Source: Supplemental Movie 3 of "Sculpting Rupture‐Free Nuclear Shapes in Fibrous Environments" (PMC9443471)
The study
The authows build suspended networks of polystyrene fibres with controlled diameter and spacing, as a simplified model of fibrous extracellular matrix, and study how cells attach, change shape and exert force on them, and how the nucleus responds.

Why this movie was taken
It is one of a set filmed on fibres of three diameters (200, 350 and 800 nm); this one is the 350-350 nm case. The cells are most likely C2C12 mouse myoblasts, the line stated for the matching figure; no drug treatment is mentioned. A droplet of suspended cells is put on the fibronectin-coated fibres. Thin horizontal fibres, about 10-12 µm apart so that a cell can attach to two, are fused to thick vertical support fibres labelled 2000 nm, about 250 µm apart. Single panel, greyscale live optical microscopy without fluorescent markers, 20x objective. The printed clock (h:min) runs from 00:00 to 01:00; the stated interval is 1-3 min. Scale bar 50 µm.

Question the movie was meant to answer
How do the area and outline of cells change over the first hour on fibres of this diameter, and do the fibres move?

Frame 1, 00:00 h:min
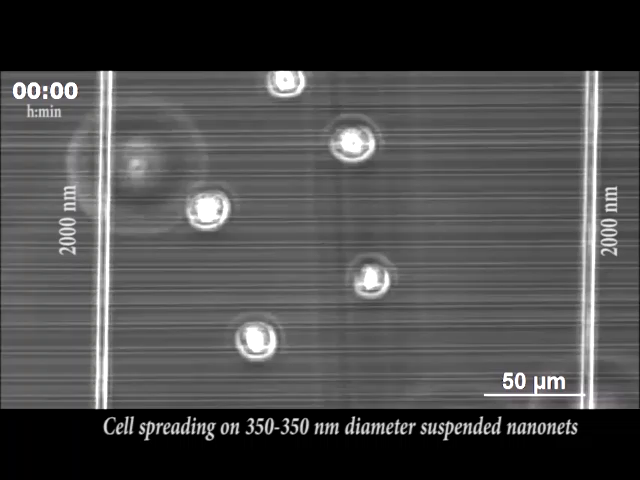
These cells, most likely C2C12 myoblasts, have just come out of suspension and must build their adhesions on a scaffold that is mostly empty space. Each 350 nm fibre offers integrins only a narrow, curved strip of fibronectin. From work on other substrates, integrins that bind fibronectin cluster and recruit talin and vinculin, and actin polymerisation then pushes the membrane outward while myosin II pulls back on the new adhesions. Here protrusions can gain a foothold only along a fibre or by bridging to the next one, so spreading should be directional, and because the fibres are suspended between thick supports, they can bend if cells pull hard enough. The movie asks how cell area and outline change in the first hour, and whether the fibres move.

At time zero spreading has not visibly begun. Five cells near the fibre plane, one of them cut off by the edge of view, are round, about 18-22 µm across and strongly refractile, as expected of thick bodies kept spherical by cortical tension; none shows a protrusion. That width is enough to reach two fibres, but contact alone does not show that integrins have engaged. Another, much more blurred cell beside one support probably lies well outside the fibre plane. The fibres run past the cells without an obvious bend, but they are slightly out of focus, so a small inward pull cannot be excluded.

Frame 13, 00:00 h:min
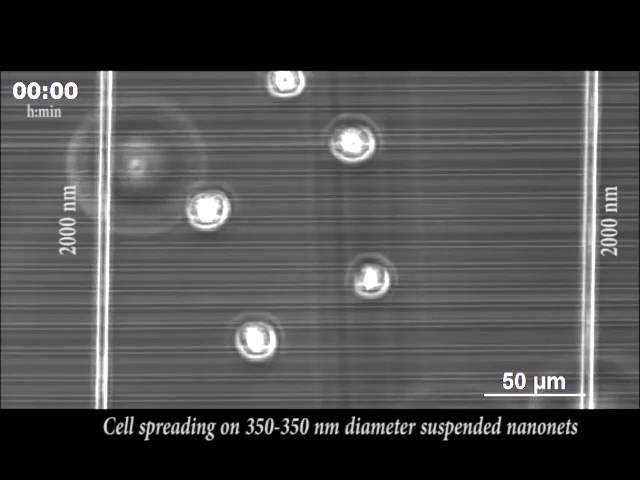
The cells are still at the starting point: the clock reads 00:00 throughout, and all five cells near the fibre plane keep the same round outline and position, with the fibres beside them unchanged. Because no experimental time has passed on the clock, this is probably a single image held on screen, so the stillness says nothing about how long the cells wait before spreading or how firmly they are attached. The blurred cell outside the fibre plane is equally unchanged, which for the same reason does not show that it has settled. What this gives is a baseline of compact, unspread cells and fibres without an obvious bend, against which later gains in area or inward bending can be judged.

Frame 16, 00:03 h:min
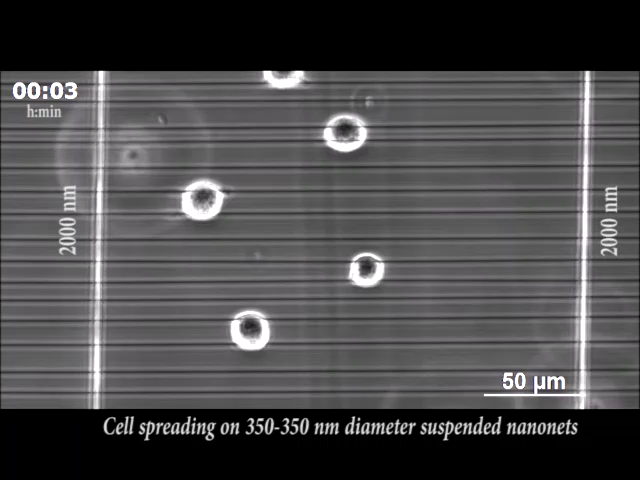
Three minutes in, the cells are still mostly in the rounded, pre-spreading state, but one may be starting to explore its fibre. The cell nearest the left support has a small, faint projection where its upper fibre leaves the cell body, absent at time zero. This is probably a first actin-driven protrusion using the fibre as its foothold, though debris on the fibre could look similar. The other cells keep smooth outlines about 20 µm or less across, so cortical tension probably still outweighs outward pushing.

The fully visible cells each lie across two fibres, which places both within reach for integrin binding. The smallest cell may already be loading its pair: each fibre dips about 0.4 µm towards it along a shallow tent that peaks at the cell, while empty fibres stay within about 0.1 µm of a straight line. That would need attachment to both fibres before any protrusion shows, with cortical tension or early myosin II contraction as the probable source. The other cells' fibres are straight. The darker cell centres come from a focus change, not reorganised contents.

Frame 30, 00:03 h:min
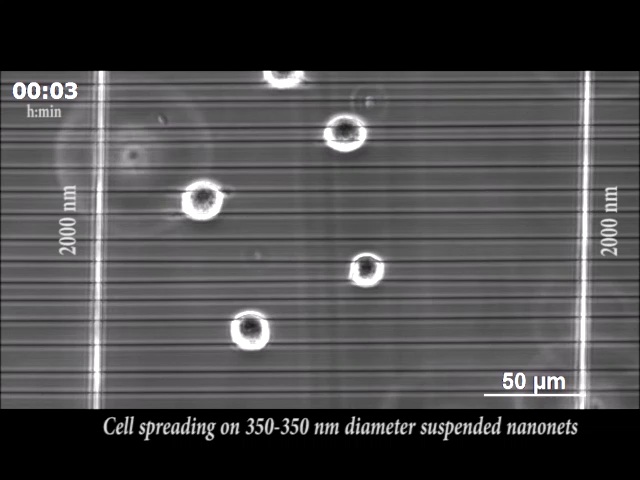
The cells have not advanced beyond their three-minute state. The clock stays at 00:03, and every rounded cell keeps the same outline and position, so this is probably one image held on screen, and the stillness does not measure a pause in spreading. The faint projection on the upper fibre of the cell nearest the left support is still there, but seeing it again in a held image does not help decide between a first protrusion and debris. If it is a protrusion held by new adhesions, it should lengthen or thicken along the fibre in later images, whereas debris should stay the same size. The slight dip of the smallest cell's fibres is likewise the same and adds no new evidence about pull; a real pull should deepen, whereas a fixed kink in the network should not.

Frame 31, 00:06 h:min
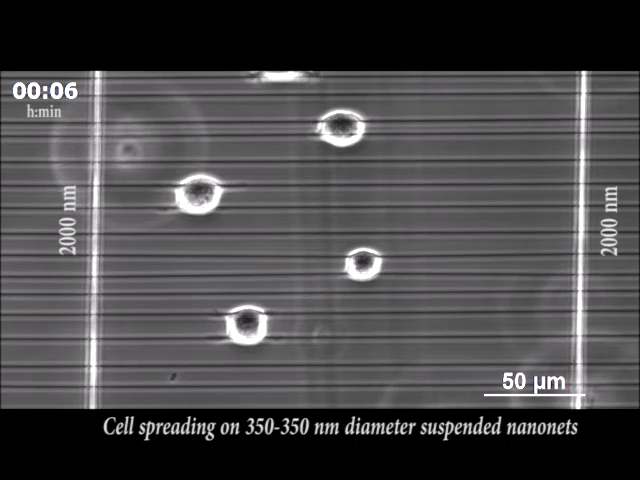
Spreading has now begun, and it runs along the fibres. The cell nearest the left support has extended its projection on the upper fibre from about 5 to roughly 10 µm, thin and tapering, which favours a protrusion over debris. The lowest full cell, smooth-edged three minutes ago, now sends fine extensions out from both sides, clearest on its lower fibre, so it is probably adhering to both fibres. Actin polymerisation probably drives these extensions, with new integrin adhesions to fibronectin holding them in place.

The left and uppermost full cells have also widened slightly along the fibres, from about 21 to 23 µm, while all the bodies remain thick and refractile, so cortical tension still largely holds their shape. The smallest cell lags in outline, yet it is pulling its fibres in further: each now dips about 0.7 µm towards it, up from 0.4 µm. That growth favours a contractile or cortical pull over a fixed kink, and means the cell is attached to both fibres although it has hardly spread. Fibres at the other cells are still essentially straight outside the bodies; their apparent bowing across the upper cell margins is probably refraction by the thick bodies.

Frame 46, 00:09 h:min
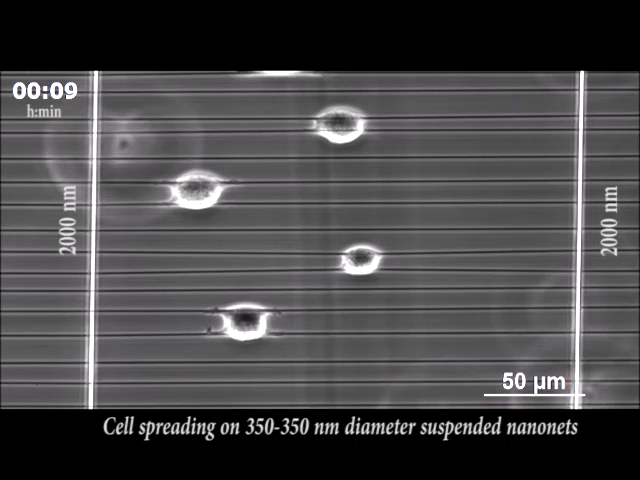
All four full cells are now spreading along their fibres, including the smallest, which lagged before. Each body has lengthened by about 2-3 µm, the left one to roughly 26 µm, while most have become slightly narrower across the fibres, so they are changing from round towards oval. The lowest cell now holds both fibres on both sides, with irregular extensions leaving all four corners, and its side nearest the left support curves inward between the two fibres. The left cell's matching side is also hollowed. This is probably membrane and cortex under tension between adhesions, since actin-driven advance has no foothold in the gap. Sharper focus makes the fine extensions easier to see but would not explain the consistent lengthening.

The two fibres flanking the smallest cell now converge clearly towards it: about 10 µm apart at the supports, they are roughly 8 µm apart beside the cell, and each dips about 0.9 µm, again more than three minutes ago. Early actomyosin contraction is the probable source, perhaps helped by cortical tension. The pairs at the other cells have only begun to narrow, by about half a micrometre, so the cell that has spread least is bending its fibres most.

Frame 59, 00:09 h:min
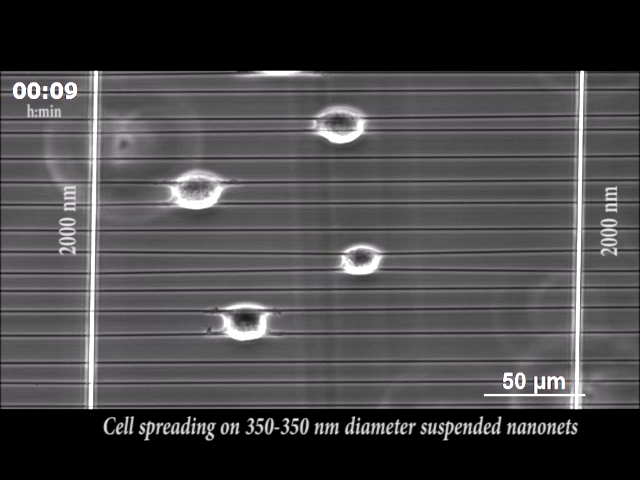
The cells have not advanced beyond their nine-minute state: the clock stays at 00:09 and every outline, extension and fibre is unchanged, so this is probably one image held on screen and not a pause in spreading. The convergence of the two fibres towards the smallest cell is also the same, which neither adds to nor weakens the case for a pull.

The held image does show that the lowest cell's extensions are uneven, with small dark knobs standing off the fibres beyond the cell body, clearest on the side nearest the left support. In other work, C2C12 protrusions on suspended fibronectin-coated polystyrene fibres extend membrane ruffles above the fibre that coil around it at the leading edge [PMC10497540]. The knobs may therefore be membrane exploring the fibre's curved surface, although a single image cannot show such motion or exclude attached debris.

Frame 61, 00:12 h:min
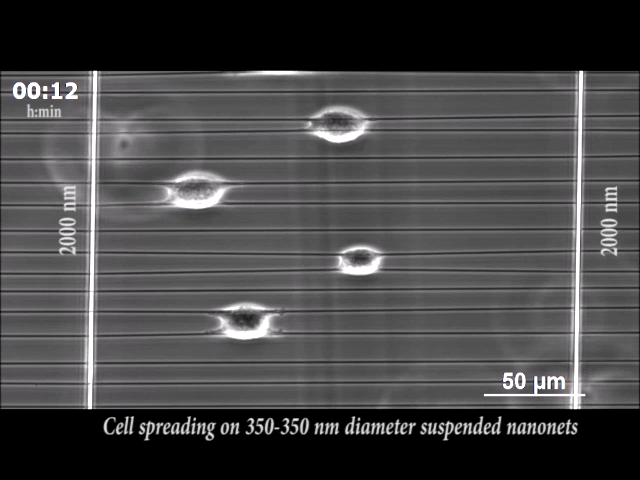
The cells keep elongating along their fibres, and the two largest lead: the left and uppermost bodies have each gained about 4 µm, reaching roughly 30 µm, with little change in width. Their ends now taper onto the fibres, as if the cell body is flowing into extensions that adhesions already hold. The smallest cell has gained only about 1 µm, yet its fibres remain the most bent, so weak attachment is an unlikely reason for its lag; strong cortical or contractile tension could be holding it round.

The lowest cell widens mainly at its corners, where the membrane broadens into wedges along both fibres while its sides stay hollow between them. The left and uppermost cells show a similar inward curve on the side nearest the left support, consistent with tensed cortex strung between adhesions.

Several dark knobs have changed within three minutes: the one standing off the lowest cell's lower fibre has flattened or gone, which favours mobile membrane over fixed debris. The fibres flanking the smallest cell have converged little further, but the pairs at the left and lowest cells are now drawn in by about 0.4 µm per fibre, so these cells have begun to load their fibres as well.

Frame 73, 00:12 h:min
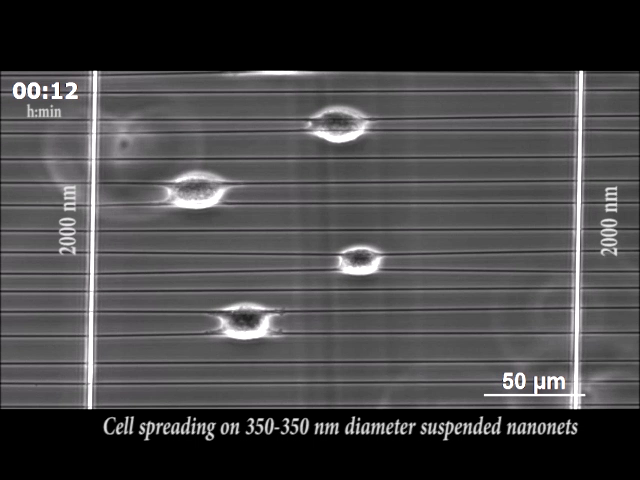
The cells have not advanced beyond their twelve-minute state: the clock stays at 00:12 and every outline, extension and fibre is unchanged. This is probably one image held on screen, so the stillness does not show that spreading has paused or that adhesions have stabilised.

The image does suggest that fibre spacing helps set each cell's outline. The uppermost cell straddles two fibres only about 6 µm apart and bulges well past both, keeping a lens shape with little hollowing at its ends. The lowest cell spans about 11-12 µm, so its fibres run near its edges, and it has wedge-shaped corners with deeply hollowed sides. A wider gap probably leaves a longer stretch of cortex unsupported between adhesions, where tension can draw it inward. With so few cells, differences in cell size or adhesion progress could explain this equally well.

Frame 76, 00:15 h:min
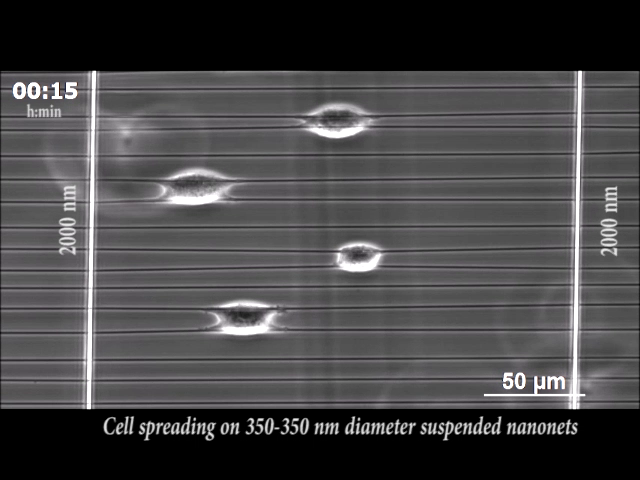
The three larger cells keep moving outward along both fibres, and their spreading is becoming more two-sided. The left cell's end facing the right support had rested mainly on its upper fibre; it now also runs out along the lower one, and the membrane between the two has changed from bulging to hollow. That switch supports the idea that hollowing follows when adhesions on two fibres hold a stretch of tensed cortex between them. The left and uppermost cells have each gained roughly 4-5 µm tip to tip, and the lowest about 3 µm between its hollowed sides.

The smallest cell has barely lengthened, so its lag persists.

On the lowest cell, a knob on the lower fibre lies about 3 µm farther out, as expected of an advancing protrusion tip, while the upper-fibre knob stays put and could be debris. Besides a shared stage drift, the fibres under cells are bending inward: each fibre of the left cell's pair now dips about 0.7 µm and the lowest cell's about 0.6 µm, nearly twice or half as much again as before, while the smallest cell's stay at about 1 µm and empty fibres stay straight. Contractile load therefore seems to rise as these larger cells gain adhesions.

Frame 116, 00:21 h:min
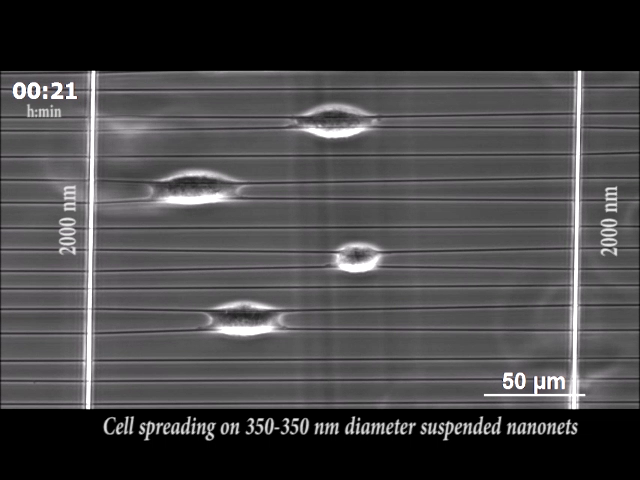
Spreading continues outward from both ends of the three larger cells. Over six minutes, the left cell lengthens from about 39 to 47 µm and the uppermost from about 34 to 44 µm tip to tip, while the lowest grows from about 28 to 35 µm between its hollowed sides. Widths change little, so the outlines are becoming longer spindles. The hollow edges of the left and lowest cells move outward but stay concave: adhesions on the fibres are probably advancing and drawing the tensed membrane and cortex between them forward.

The fibres are drawn in further as the cells lengthen. The left cell's pair, about 11 µm apart at the supports, is now roughly 8 µm apart beside the cell, and the lowest cell's narrows from about 12 to 9-10 µm, with empty fibres still straight; actomyosin contraction acting through the adhesions is the probable cause. The smallest cell still lags in body length and its fibres have bent only slightly more, but it has put a thin wedge onto its lower fibre towards the left support, probably an early actin-driven protrusion.

The lowest cell's upper-fibre knobs have disappeared as its edge advanced, so they may have been membrane rather than debris. The blurred cell outside the fibre plane has lost its round rings and become a streak along the fibre direction, so it is probably elongating too.

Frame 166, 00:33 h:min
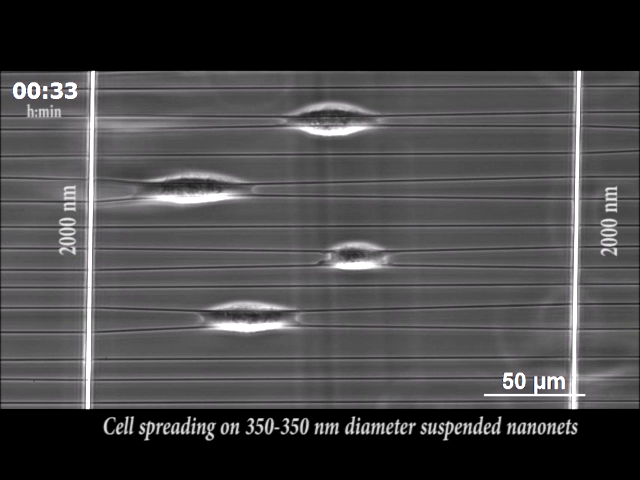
Spreading along the fibres continues, and the cells pull the fibres in further. The left cell's pair runs about 11 µm apart at the supports and the lowest cell's about 12 µm, but they narrow to roughly 6 and 8 µm where they meet the cells, about 1.5 µm closer than twelve minutes ago, while fibres without cells stay straight. The uppermost and smallest cells' pairs narrow less, to roughly 5 and 7 µm. The slope extends well beyond the cell bodies, so refraction cannot explain it. Actomyosin contraction is the probable source, aided by tension in the concave edges, with fibronectin adhesions passing the load to the fibres.

Between their hollowed ends, the left cell has lengthened from about 42 to 58 µm, the lowest from 36 to 47 µm and the uppermost from about 40 to 47 µm, all slightly narrower. The smallest cell is ending its lag: it grows from about 24 to 28 µm between its ends, with wedges and hollowed edges at both. Since its fibres were already bent before it spread, the lag is better explained by tension holding the body round, or slow protrusion, than by a failure to attach.

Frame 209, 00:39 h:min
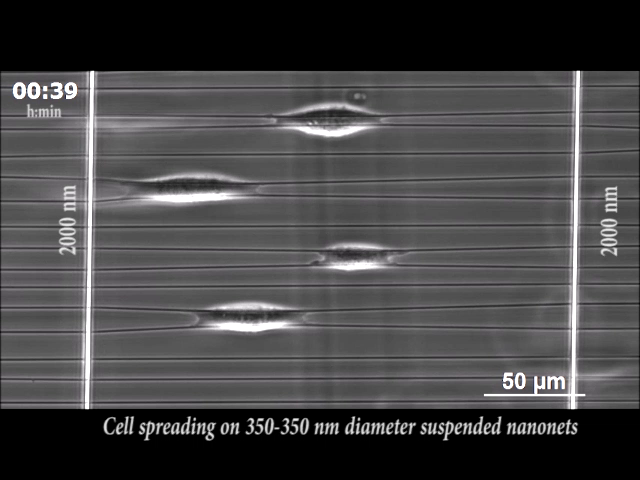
All four cells keep extending along their fibres at a similar pace, which means the smallest is now growing fastest for its size. Between its hollowed edges it grows from about 27 to 33 µm in six minutes. Its upper-fibre wedge towards the right support shoots out first, within three minutes, and the membrane between the fibres then advances behind it. This order fits protrusions gaining adhesions on the fibres before drawing the suspended edge forward. The cell's bright halo also shrinks, so the rounded body is probably flattening as its contents and membrane spread into the new length.

The left, lowest and uppermost cells each gain about 6-7 µm. The uppermost advances mostly towards the left support, so its two ends need not progress equally.

The fibre pairs remain drawn in at the left and smallest cells without further narrowing, and the lowest cell's pair closes only slightly more. Contractile load therefore seems largely sustained, although small changes in force could escape notice.

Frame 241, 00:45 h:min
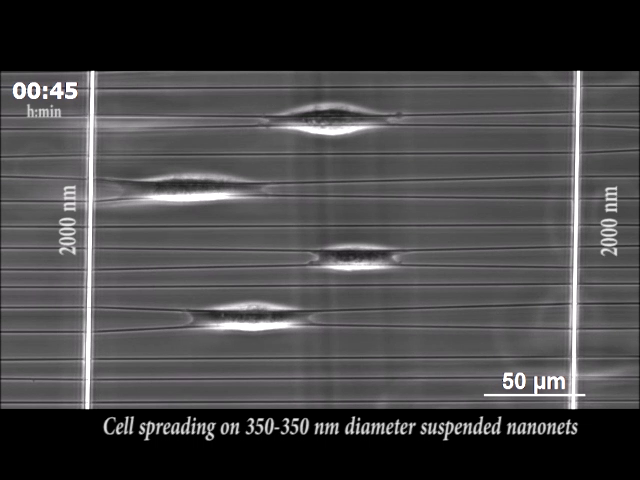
All four cells keep extending along their fibres, and the smallest cell's end facing the right support becomes more even. The thin upper-fibre wedge that led no longer stands out so far, while the hollowed edges behind it keep advancing, by about 5-6 µm over both ends, and the body fills in and becomes more box-like. The cell is probably consolidating, with cytoplasm and membrane moving into a space the protrusion had already anchored, though slight retraction of the tip would also shorten the wedge.

The left and lowest cells each gain about 5-6 µm, shared between both ends, and the uppermost at least as much. In the last three minutes a dark knob appears on the uppermost cell's upper fibre, just beyond its leading edge. It may be membrane at an exploring tip, or debris, since particles are drifting nearby.

The fibres stay drawn in, steadily at the left and smallest cells and perhaps 0.1 µm per fibre more at the lowest, so adhesions are advancing under a roughly steady contractile load.

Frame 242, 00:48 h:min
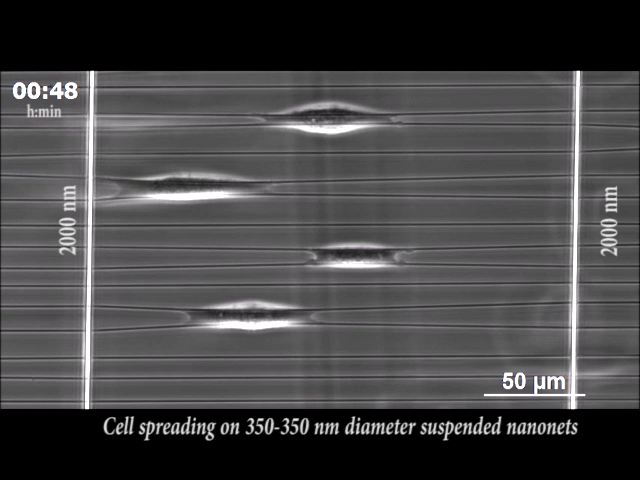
The cells are still spreading along their fibres, but each gains only a few micrometres in these three minutes. The left cell's hollow ends both move outward, together adding about 4-5 µm, and the lowest cell adds roughly 1 µm at each end. Both keep smooth, concave edges, as expected if adhesions creep forward on the two fibres and carry the tensed membrane between them.

The smallest cell has pushed a thin wedge out again along its upper fibre towards the right support, where the previous one had receded, while its body barely lengthens. Its protrusions therefore seem to advance in bursts, with slower filling-in behind, probably as actin pushes forward before new adhesions can carry the body.

The dark knob beyond the uppermost cell's end has gone from the upper fibre, and a small irregularity now lies nearer the lower one. Mobile membrane or departing debris would both fit. The fibres stay drawn in without clear further bending, so contractile load still looks steady.

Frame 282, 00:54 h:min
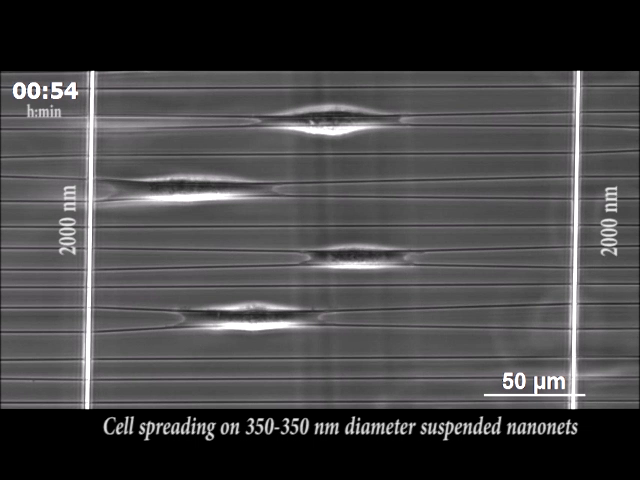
All four cells are still extending along their fibres, now with smoother, more even ends. The smallest gains about 8 µm in six minutes between its hollowed edges (roughly 40 to 48 µm), somewhat more at the end facing the right support. The membrane there has caught up with the upper-fibre wedge, forming one concave edge between both fibres. This again fits a protrusion leading and tensed membrane following once adhesions hold on each fibre. Its halo is also thinner, so the body is probably still flattening.

The lowest and left cells each gain about 6 µm. The uppermost cell's ragged end facing the right support has become a clean concave arc without a knob, which does not settle whether that was membrane or debris.

The fibres at the smallest cell bend again after about twenty minutes of little change: each dips about 1.5 µm, up from 1.2-1.3 µm six minutes ago, and the pair is now roughly 6 µm apart at the cell. Its contractile load therefore probably rises as it lengthens. Bending at the left and lowest cells has not clearly deepened, so their load seems steady as they spread.

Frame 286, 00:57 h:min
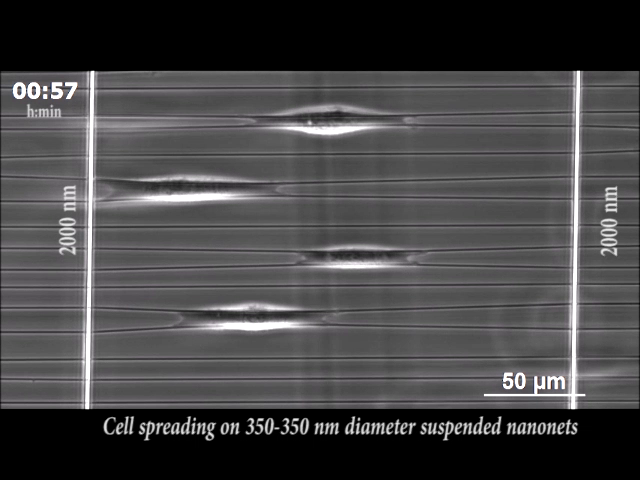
The cells are still spreading as the hour nears its end, and the smallest advances at both ends. It gains about 4 µm between its hollowed edges (roughly 48 to 53 µm), split almost evenly; towards the left support a short wedge on the lower fibre leads the concave edge, as wedges did earlier on the opposite side. Protrusion on a fibre followed by the suspended edge therefore seems to work at either end, probably as new adhesions let actin-driven tips hold.

The uppermost cell gains a similar amount from both ends. Its clean arc facing the right support has become pinched and uneven, with dark material just ahead on the lower fibre, probably a new exploring protrusion. The lowest cell's edge on that side also becomes less regular as it moves out by a few micrometres, while the left cell adds about 2 µm at its matching end.

The fibres remain drawn in with at most about 0.1 µm of further bending, so the cells appear to lengthen under a contractile load that is already established.

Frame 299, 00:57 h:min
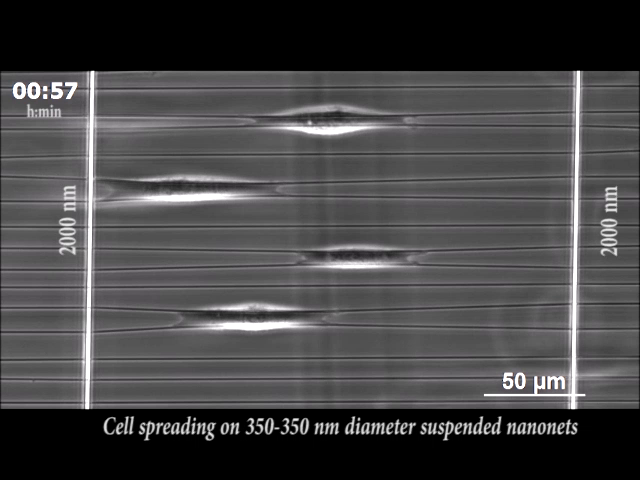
The cells have not advanced beyond their 57-minute state. The clock stays at 00:57 and every outline, edge and fibre is unchanged, so this is probably one image held on screen and does not show that spreading has reached a plateau.

The held image does show how the scaffold limits what a cell can bend. The left cell's end facing the left support has thin wedges running along both fibres almost to the support, with its concave edge about 5 µm behind. There the fibres stay roughly 9-10 µm apart, close to their spacing at the thick support they are fused to. At its opposite end, far from any anchor, they are drawn to about 6 µm apart. A fibre is stiffer to sideways load close to its anchor, so similar actomyosin tension at both ends could produce this difference. Fibre spacing therefore cannot be read directly as force, though weaker contraction near the support is also possible.

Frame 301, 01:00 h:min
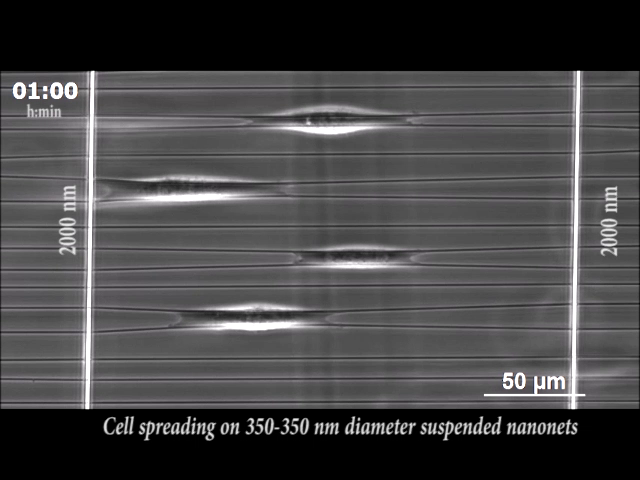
At the one-hour mark the cells are still spreading, with no plateau yet. The smallest cell gains about 3 µm between its hollowed edges (53 to 56 µm), shared between both ends, and the uppermost adds rather more.

Ragged and smooth edges trade places. The left cell's clean arc facing the right support now carries irregular membrane reaching several micrometres along its upper fibre, while the lowest and smallest cells' uneven ends facing that support have smoothed into concave arcs. This fits repeated cycles in which actin-driven protrusions probe the fibres, then tension rounds off the membrane between them, although smoothing could also include retraction of the tips.

Over the hour, cells about 20 µm across have become elongated bodies roughly 55-90 µm long, growing along the fibres and narrowing across them. The fibres under cells are still bent, by about 1.5-2 µm each at the left, lowest and smallest cells, while empty neighbours stay straight, so the deflection is local to attached cells. Actomyosin contraction is its probable source.

